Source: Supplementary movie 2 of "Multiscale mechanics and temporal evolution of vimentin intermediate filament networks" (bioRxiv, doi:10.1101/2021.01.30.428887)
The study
The authors use purified recombinant human vimentin, without cells, to separate what filament length, single-filament mechanics and contacts between filaments each contribute to network mechanics.

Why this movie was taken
It is one example of the filament-filament contact experiment. Two single filaments, each attached between two 4.5 µm polystyrene beads held in a quadruple optical trap, are brought into contact perpendicular to each other in a microfluidic flow cell. One filament is then moved across the other in the same plane at 0.55 µm/s, while the force on one bead is recorded. Vimentin is partly labelled (about 4%) with Atto647N and imaged by confocal microscopy (excitation lasers 532 and 638 nm). Red is probably the Atto647N channel; the meaning of green is not stated. The round objects are the beads; not all four need be in view. The measuring buffer of this example is not stated with the movie (the study varies MgCl2 and the detergent TritonX-100). Single panel; no clock or scale bar; frame interval not given.

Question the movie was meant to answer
What happens to the two filaments when one is moved across the other?

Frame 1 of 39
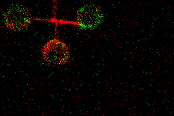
The system is two single vimentin filaments, rebuilt from pure protein, so any attraction between them must come from vimentin and the surrounding buffer rather than from cellular crosslinkers. Vimentin's α-helical proteins pair into coiled coils and assemble laterally and end to end into flexible, roughly 10 nm wide filaments. From other work, these filaments stretch greatly before breaking because their α helices unfold under load (PMC10273143). In networks, hydrophobic patches (PMC3972185) and charged residues, the latter helped by ions such as Mg2+, are thought to let filaments stick where they cross. The experiment moves one filament across the other in the same plane: a weak contact should let it slip through, whereas a bond should pull the other filament out of line until the bond or a filament gives way.

Now the filaments cross nearly at right angles. One spans about 8 µm between two beads, judged against bead size; the other runs from the third bead through the crossing and out of view, presumably to the fourth. Both are nearly straight, so neither carries a large sideways load. The Atto647N signal, probably, is stronger along one half of the spanning filament, perhaps from uneven labelling or extra attached vimentin. Overlap alone cannot show whether they are bound.

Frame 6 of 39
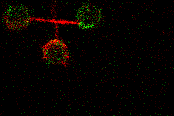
The two vimentin filaments stay crossed without a clear pull, so the contact has not yet been tested. The beads keep their spacing, the crossing stays at nearly the same place along the spanning filament, and that filament remains straight. The crossing filament's segment beyond the contact lies slightly to one side of the segment next to the bead, by about 0.3 µm on average, in all six frames. That is as easily a small tilt of the filament as a kink at a contact, and is not evidence of a bond.

If the two surfaces already touch, subunits have time to meet and weak hydrophobic or ion-assisted bonds could be forming, but nothing here shows it. Only sustained pulling can separate a bond from simple overlap.

The brighter half noted earlier is a lasting property of the spanning filament. Its Atto647N signal per length stays roughly 1.5 to 2 times that of the other half, although the ratio flickers, so this half probably carries more dye or more vimentin.

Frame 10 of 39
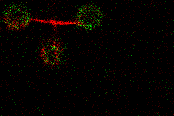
The crossing vimentin filament is probably being moved in height, to adjust how the two filaments meet, rather than pulled along. The system holds its geometry until the last frame, when the third bead abruptly loses its sharp Atto647N rim, looks smaller, and shifts about 0.7 µm along the spanning filament. Its filament fades on both sides of the crossing. The spanning filament and its beads stay sharp, so the whole field has not drifted out of focus. The fading argues for tilting or leaving the focal plane, not breakage, because a short piece still meets the crossing.

The spanning filament bends by roughly 0.2 µm toward the third bead at the crossing, as it would if pressed or pulled there. This is more than in the earlier frames but still small, and a single frame does not show a bond. Until now the two filaments may only have overlapped at different heights, giving bonds no chance to form.

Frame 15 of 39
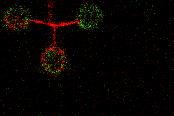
The contact between the two vimentin filaments now carries load. The third bead returns to focus, then moves about 1.2 µm away from the spanning filament in a single frame, and the spanning filament bends into a shallow V pointing toward it, far beyond flicker. The bead travels along its own filament, so an unattached filament should slip lengthwise through the crossing with little bending. The V therefore argues for a bond, or at least strong friction. At the stated speed of 0.55 µm/s such a step takes about 2 s, so the contact resists from the very start of the pull and probably formed while the heights were being adjusted.

The crossing filament's two segments meet the spanning filament almost 1 µm apart, an offset that persists over several frames. The filaments perhaps adhere along a short stretch, with many weak hydrophobic or ion-assisted links sharing the load.

The crossing moves less than the bead, so the segment between them lengthens by roughly half a micrometre, through stretching, partial slip or straightened slack. Neither filament has visibly broken.

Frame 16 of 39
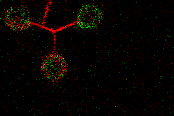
The bond between the two vimentin filaments holds as the load rises. The third bead retreats another 1.2 µm or so along its own filament, and the point of the V follows almost one for one, so the segment between them barely lengthens. Lengthwise slip there is therefore small, and the lengthening in the previous step was perhaps slack being taken up. The spanning filament is now roughly 5% longer between its beads, a strain that vimentin easily tolerates in other work.

The crossing filament's far segment now meets one arm of the V more than 2 µm from its tip, against about 1 µm before, and that arm kinks slightly toward it, so this contact also carries load. The filaments have probably zipped together along the arm, adding weak links that share the force. Brightness leans the same way: this arm belongs to the dimmer half of the spanning filament, yet between the two meeting points it now gives about one and a half times the Atto647N signal per length of its part nearer the bead, and matches the naturally brighter arm. A second contact sliding along the arm is not excluded. Neither filament has visibly broken.

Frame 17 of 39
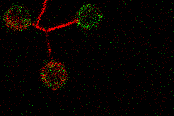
The two vimentin filaments remain joined, but the system now yields differently: the third bead retreats another 1.4 µm, yet the V gets no deeper. Instead, the crossing filament's near segment lengthens from about 3.8 to 5.3 µm and dims. Fewer dyes per unit length would do this, so the segment is probably stretching, perhaps as coiled coils unfold. Slip through the contact could also lengthen it, but would not by itself explain the dimming; slight defocus could.

Both meeting points also shift 1 µm or more along the spanning filament toward one bead, staying about 2 µm apart. The joined stretch has therefore stopped growing, and it moves as a unit. Sliding, with weak bonds breaking and reforming, fits best, because the arm left behind lengthens by about 30% without obvious dimming; uneven stretching of the two arms remains possible. Both crossing segments now lean back from the contact, so the short arm probably carries much of the load. No break is evident.

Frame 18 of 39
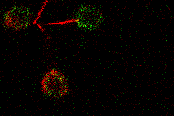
The joined vimentin filaments now yield abruptly. The third bead retreats another 1.6 µm or so, yet the long arm swings back the other way, almost straight across, and the remaining contact shifts about 0.4 µm away from that bead, so much less of the pull reaches the spanning filament.

The tip of the V has come apart, leaving a bright stub of about 2 µm that still points from the contact toward the third bead. Its length matches the joined stretch, so the crossing filament has probably peeled off as its weak links failed in turn. The long arm's bright part also keeps its length, with only faint signal bridging it to the contact, so that filament may instead have broken at the tip, or thinned there by stretching.

The near segment dissolves into scattered, faint Atto647N signal. It could be ruptured, slack and moving during the scan, or extremely stretched; its curved path argues against a taut filament. The far segment still bends at the contact, so one bond apparently survives near the short arm's bead.

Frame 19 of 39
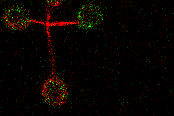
The main bond has probably let go, releasing the spanning filament while both vimentin filaments survive. The spanning filament again runs continuously between its beads with only a shallow bend, although the third bead retreats another 1.3 µm or so. The crossing moves about 2 µm away from the short arm's bead, and the crossing filament's two segments now meet at one point, so the joined stretch has unzipped. Many weak links failing in turn would do this without cutting either filament; a remaining weak contact could explain the slight bend.

The fourth bead enters view, following the third, so the crossing filament is travelling lengthwise through the crossing. Its near segment is continuous, which argues against the rupture I considered. About 2 µm beside the crossing is bright, probably the former stub, while the rest is dim and ragged. That part may remain stretched, with coiled coils unfolded, or be moving out of focus. The spanning filament's fuzzier long arm suggests fluctuating slack, perhaps from residual lengthening.

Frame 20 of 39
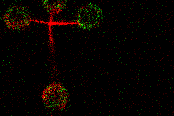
The crossing filament now slides through a weak contact instead of dragging the spanning filament along. The third bead retreats about another 1 µm and the fourth follows by a similar amount, so the segment nearest the third bead gains roughly the length the far segment loses. The spanning filament's shallow bend does not deepen, so resistance at the crossing stays low, probably from weak links breaking and reforming.

The contact has not clearly vanished. The crossing shifts about 0.5 µm toward the long arm's bead, yet the crossing filament still bows toward the short arm, as a lagging link, or slack, would allow.

Denser Atto647N signal now extends further beyond the crossing, which fits less stretched filament passing through it. The part near the third bead is fainter and more diffuse, so it may be slack or defocused; stretching alone would not blur it. The long arm looks sharper again, which weakens my suggestion that it was left slack.

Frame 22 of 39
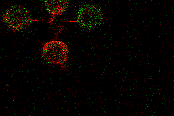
The pull stops and the crossing vimentin filament is then carried quickly back to where it started, which takes the load off it. At first the third bead pauses: the contact stays put, the spanning filament keeps its shallow bend, and the segment near that bead sharpens into a thin line. Its earlier haze was therefore probably defocus more than slack.

The third bead then returns more than 7 µm within a single frame, to its starting place, far faster than it retreated. Such an exact return means that the trap was steered back, not that a broken filament recoiled. The fourth bead still appears where it was, probably because the image is built line by line and its part was recorded before the return. The crossing filament's short, misaligned pieces would then be moments of one moving filament, although slack could add to this.

The spanning filament shows only two sharp stubs, straight and almost in line, with nearly 5 µm missing around the crossing. The missing part is the part that had been bent toward the third bead. If the returning filament drew it back past the line being recorded, it would be skipped, so this is better explained by movement during the scan than by rupture, though this frame alone cannot exclude a break.

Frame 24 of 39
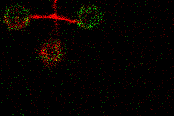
Both vimentin filaments have survived, and their contact now carries load in the opposite direction. The spanning filament again runs unbroken between its beads, so the earlier gap was not a rupture; movement while the image was being recorded explains it best.

The fourth bead is gone from view, while the third is already at its starting place. Both beads of the crossing filament have thus probably been moved back together, and the fourth merely appeared to lag. The crossing filament was drawn back lengthwise through the contact and took the spanning filament with it: the spanning filament now bends about 0.6 µm toward the fourth bead and stays that way, reversing its earlier bend. The segment on that side is fairly straight, while the one near the third bead is wavy and faint, as expected if tension passes into the spanning filament at the contact. Weak links there probably persisted or re-formed; simple friction or vertical pressing could also contribute.

The third bead then loses its rim and shifts about 0.7 µm along the spanning filament, its segment fading with it. As at frame 10, this suggests a height change rather than breakage. The brighter junction may be a short joined stretch or just overlap.

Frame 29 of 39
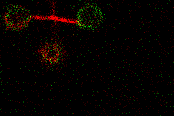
The contact between the two vimentin filaments loses part of its load, then sits nearly unchanged. At the start of the interval, the spanning filament's bend toward the fourth bead shrinks to roughly half but does not vanish, and the meeting point stays at almost the same place along it. The crossing filament's far segment turns faint and diffuse in the same step, joining the already faint segment next to the third bead, while the spanning filament stays sharp. Since both segments blur and the third bead keeps its soft rim, the crossing filament has probably been moved in height as a whole; neither a break nor stretching would explain this as well.

The remaining bend could reflect weak links still holding, vertical pressing, or slight friction. Holding still may let hydrophobic or ion-assisted bonds re-form if the surfaces touch, but with the filaments at uncertain heights, nothing here shows it. The spanning filament stays continuous and shows no clear new damage after the earlier pull.

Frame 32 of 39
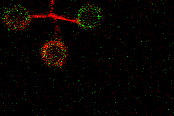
The crossing vimentin filament probably returns toward the plane of the spanning one, and their contact takes up load again. Over three steps the third bead regains its Atto647N rim and full width and shifts about half a micrometre back along the spanning filament, reversing the height change I inferred earlier. The bend toward the fourth bead deepens in step, from roughly 0.3 to 0.6 µm, while the meeting point stays put, so the junction is not sliding freely. Surviving or re-formed weak bonds could hold it; friction or one filament pressing on the other could do the same, especially as the fourth bead's position is unseen.

The far segment sharpens into a straight line, as expected under tension. The near segment stays faint and broken although its bead is in focus, so it is probably slack or tilted out of plane, and seems to meet the spanning filament about 0.8 µm beside the far one. A short joined stretch may span that gap. The spanning filament remains unbroken.

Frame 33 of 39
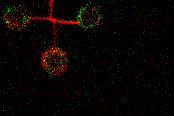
The crossing vimentin filament is being drawn back toward the third bead, probably starting a second pull, and its contact passes through near-balanced load. The third bead retreats about 1.3 µm, and the meeting point follows by about 0.8 µm. The spanning filament thereby loses its bend toward the fourth bead and runs almost straight. It is not yet clearly pulled the other way, so part of this movement is probably its own elastic recoil as the far side yields; the fourth bead, out of view, may be following.

The near segment becomes a thin, straight, continuous line about half a micrometre longer, which supports the earlier reading that it was slack or tilted. Its remaining faintness could reflect fewer dyes per length or slight defocus.

The two segments still meet the spanning filament about 0.7 µm apart, at opposite ends of a bright, tilted step. Opposing pulls on a short joined stretch would produce this shape, favouring weak bonds over simple overlap, though friction remains possible. Neither filament has visibly broken.

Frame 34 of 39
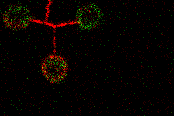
The contact between the two vimentin filaments now clearly resists a second pull, so bonds survived the earlier release or re-formed after it. The third bead retreats another 1.4 µm or so and draws the spanning filament into a V about 1 µm deep, roughly 3% longer than when straight. The point of the V follows for about 1 µm, while the near segment gains only about 0.3 µm by stretching, slipping or losing slack.

The crossing filament's far segment now meets one arm about 1.7 µm from the point, against 0.7 µm before, and leans away from that meeting place. As in the first pull, the filaments have probably zipped together along this arm, recruiting more weak hydrophobic or ion-assisted links. The Atto647N signal per length rises from about 9 to 16 units where the new joined stretch forms, as expected for two filaments side by side, but the rest of the arm is patchy in this frame, so a second contact sliding along it is not excluded. The repeat suggests that the first release did little lasting damage to their ability to bind. The near segment's patchy signal is not evidence of a break, because the V is still held.

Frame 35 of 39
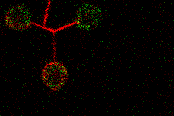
The bond holds as the second pull builds, and part of the load now passes through the spanning vimentin filament into its beads. The third bead retreats another 1.3 µm or so; the point of the V follows by about 0.8 µm, steepening both arms. The spanning filament itself lengthens little, because both of its beads are drawn inward by similar amounts and now lie about 0.5 µm closer together than when unloaded; the attachment of the arm next to the far segment also shifts around its bead. Optical traps act like soft springs, so this inward movement reports rising tension. It exceeds anything in the first pull, when the beads approached by 0.2 µm at most.

The near segment gains a few tenths of a micrometre and becomes fainter and more scattered. Stretching could lower its dye density, but slight slip or defocus remains possible. The two meeting points stay about 1.8 µm apart, barely more than before, so zipping has nearly stopped and the existing weak links now carry the extra load. Neither filament shows a clear break.

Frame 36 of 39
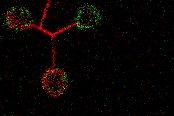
The joined vimentin filaments hold, but their junction now creeps toward the bead on the short arm, as it did in the first pull just before the main bond failed. The third bead retreats another 1 µm or so and the point of the V follows by about 0.6 µm. The two beads of the spanning filament come a further 0.1–0.2 µm closer together and dip slightly toward the third bead, so tension in the traps is probably still rising.

The far segment's meeting point travels further along its arm than the V's point does, widening their separation from about 1.9 to 2.3 µm. Zipping has therefore probably resumed. The arm's Atto647N signal per length steps up at the meeting point, from about 7–8 units outside to 12–17 inside, which fits two filaments lying side by side better than local stretching or a sliding second contact. The spanning filament's total length barely changes, so its yielding is mostly rearrangement.

The near segment gains only about 0.3 µm and looks more continuous, which weakens the case that its earlier scatter meant dye dilution by stretching. No break is evident.

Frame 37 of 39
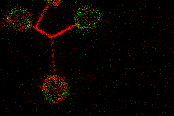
The second pull now resembles the stage of the first just before the main bond failed: the vimentin junction holds, while the near segment yields more. The third bead retreats about 1.2 µm but the V's point follows by only 0.4 µm, so that segment gains roughly 0.7 µm and becomes faint and patchy. Stretching with coiled-coil unfolding could do this, though slip or slight defocus remains possible.

The two meeting points spread from about 2.3 to 3 µm apart, longer than the joined stretch in the first pull, and the far one lies within about 1 µm of the short arm's bead. The fourth bead enters view, so the crossing filament is being drawn along from both ends. The short arm runs almost straight through the far meeting point, its earlier kink nearly gone, suggesting that the far segment carries little load there. Its filament could thus zip on by weak bonds, or the contact could be sliding. No break is evident.

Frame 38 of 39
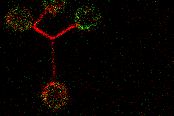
The two vimentin filaments stay joined, and their contact zips or slides along the short arm until it nearly reaches that arm's bead. The far segment's meeting point moves about 0.4 µm closer to this bead, while the V's point shifts about 0.3 µm toward the third bead and the long arm. Their separation therefore grows from about 3 to 3.8 µm. The far segment loses roughly 0.9 µm as the fourth bead advances, and it looks fainter, so it probably carries little tension and can be laid down link by link. A sliding second contact remains possible.

The third bead retreats another 1.2 µm or so, but the near segment gains about 0.9 µm of it and stays faint although its bead is sharply rimmed. That favours stretching, perhaps with coiled-coil unfolding, or slip over defocus. The spanning filament's length and bead positions barely change, so load on its traps has probably almost levelled off. No break is evident.

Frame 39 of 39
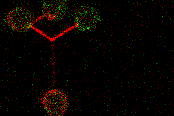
The movie ends with the two vimentin filaments still joined and one side of the contact slack. The fourth bead advances about 1 µm and the far segment, straight before, now bows into an arc, so it carries almost no tension. The third bead retreats another 1.2 µm or so and the V stays sharp, so the contact must hold nearly all the pull. A freely sliding filament would have drawn that slack through, which favours bonds or strong friction.

The near segment lengthens by roughly 1 µm while the V's point follows by only 0.2 µm. The far segment loses little contour length, so slip, which I left open last time, now seems minor. The fainter signal beside a sharply rimmed bead fits stretching, probably with coiled-coil unfolding.

The far meeting point has reached the short arm's bead, so the filaments have probably zipped along that whole arm, though the far segment could also stick to the bead. Unlike in the first pull, no release or break is seen.

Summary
Two purified vimentin filaments meet without cellular crosslinkers, so their own contact must transmit force. Times are frame numbers because no frame interval is given; the stated 0.55 µm/s and the bead's steps of about 1.2 µm imply roughly 2 s per frame.
- Frames 1–10: the filaments cross with little load, while one is probably adjusted in height.
- Frames 15–17: the crossing filament is drawn lengthwise. The spanning filament bends into a V, and the segment under tension lengthens and dims. The two meeting points separate, probably because the filaments zip together through many weak links.
- Frames 18–20: the main contact gives way, and the crossing filament slides with low resistance.
- Frames 22–32: the crossing filament is carried back to its start within frame 22. The apparent gap in the spanning filament there is probably movement during the scan; it is intact afterwards, and the contact carries load in the opposite direction.
- Frames 33–39: a second pull restores the V. The near segment lengthens from about 4.6 µm at frame 34 to 8 µm at frame 39, the spanning filament's beads are drawn about 1 µm closer together, and the far segment goes slack. The contact holds to the end.

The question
The filaments do not simply slide past each other. Their contact holds, bends the spanning filament, stretches the crossing one, probably zips, and can then release and take load again. Frames 15–17 show resistance, frames 18–20 release, and frames 34–39 renewed resistance. At frame 39 the V stays sharp although the far segment is slack, which is the best evidence against free sliding. The intact spanning filament after the return shows that the first pull did not cut it.

The movie answers the question clearly for behaviour but only partly for mechanism. Without the force trace or buffer, it cannot give bond strength, separate bonding from strong friction, or identify hydrophobic or ion-assisted links.

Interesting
1. The contact recovers and may strengthen. The second V reaches more than 2.5 µm deep without release, whereas the first, about 1.5 µm deep, failed at frame 18. The spanning filament's beads approach each other by about 1 µm in the second pull but by 0.2 µm at most in the first, so the second contact bears more load along that filament. Rest or a longer joined stretch could recruit more links. Recovery is fairly certain; strengthening is tentative because the geometry differs. Repeated pulls with varied waiting times, Mg2+ and TritonX-100, with force recorded, would test it.

2. The filaments probably zip together. Their meeting points separate from about 1.7 to 3.8 µm between frames 34 and 38. The short arm belongs to the half of the spanning filament that is dimmer at rest (about 0.6 of the other half), yet it brightens to match the long arm as the joined stretch spreads along it, while the part not yet reached stays dim. Two filaments side by side would do this. In the study's other example, the crossing filament's two segments keep meeting the spanning filament at one point and no joined stretch forms, so zipping is not inevitable. My confidence is moderate to high. Labelling each filament with a different dye would settle it.

3. Strain is confined to one side. The near segment almost doubles in length between frames 33 and 39 while its total Atto647N signal stays about the same. Slip would have brought in more dye, so this is mostly stretching, while the far segment slackens. From other work, vimentin yields by α-helix unfolding at strains of about 0.15 to 0.8 (PMC10273143), and the strain here reaches the upper end of that range or beyond, so unfolding is likely though not seen. Fiducial dyes and force-extension curves would test it.

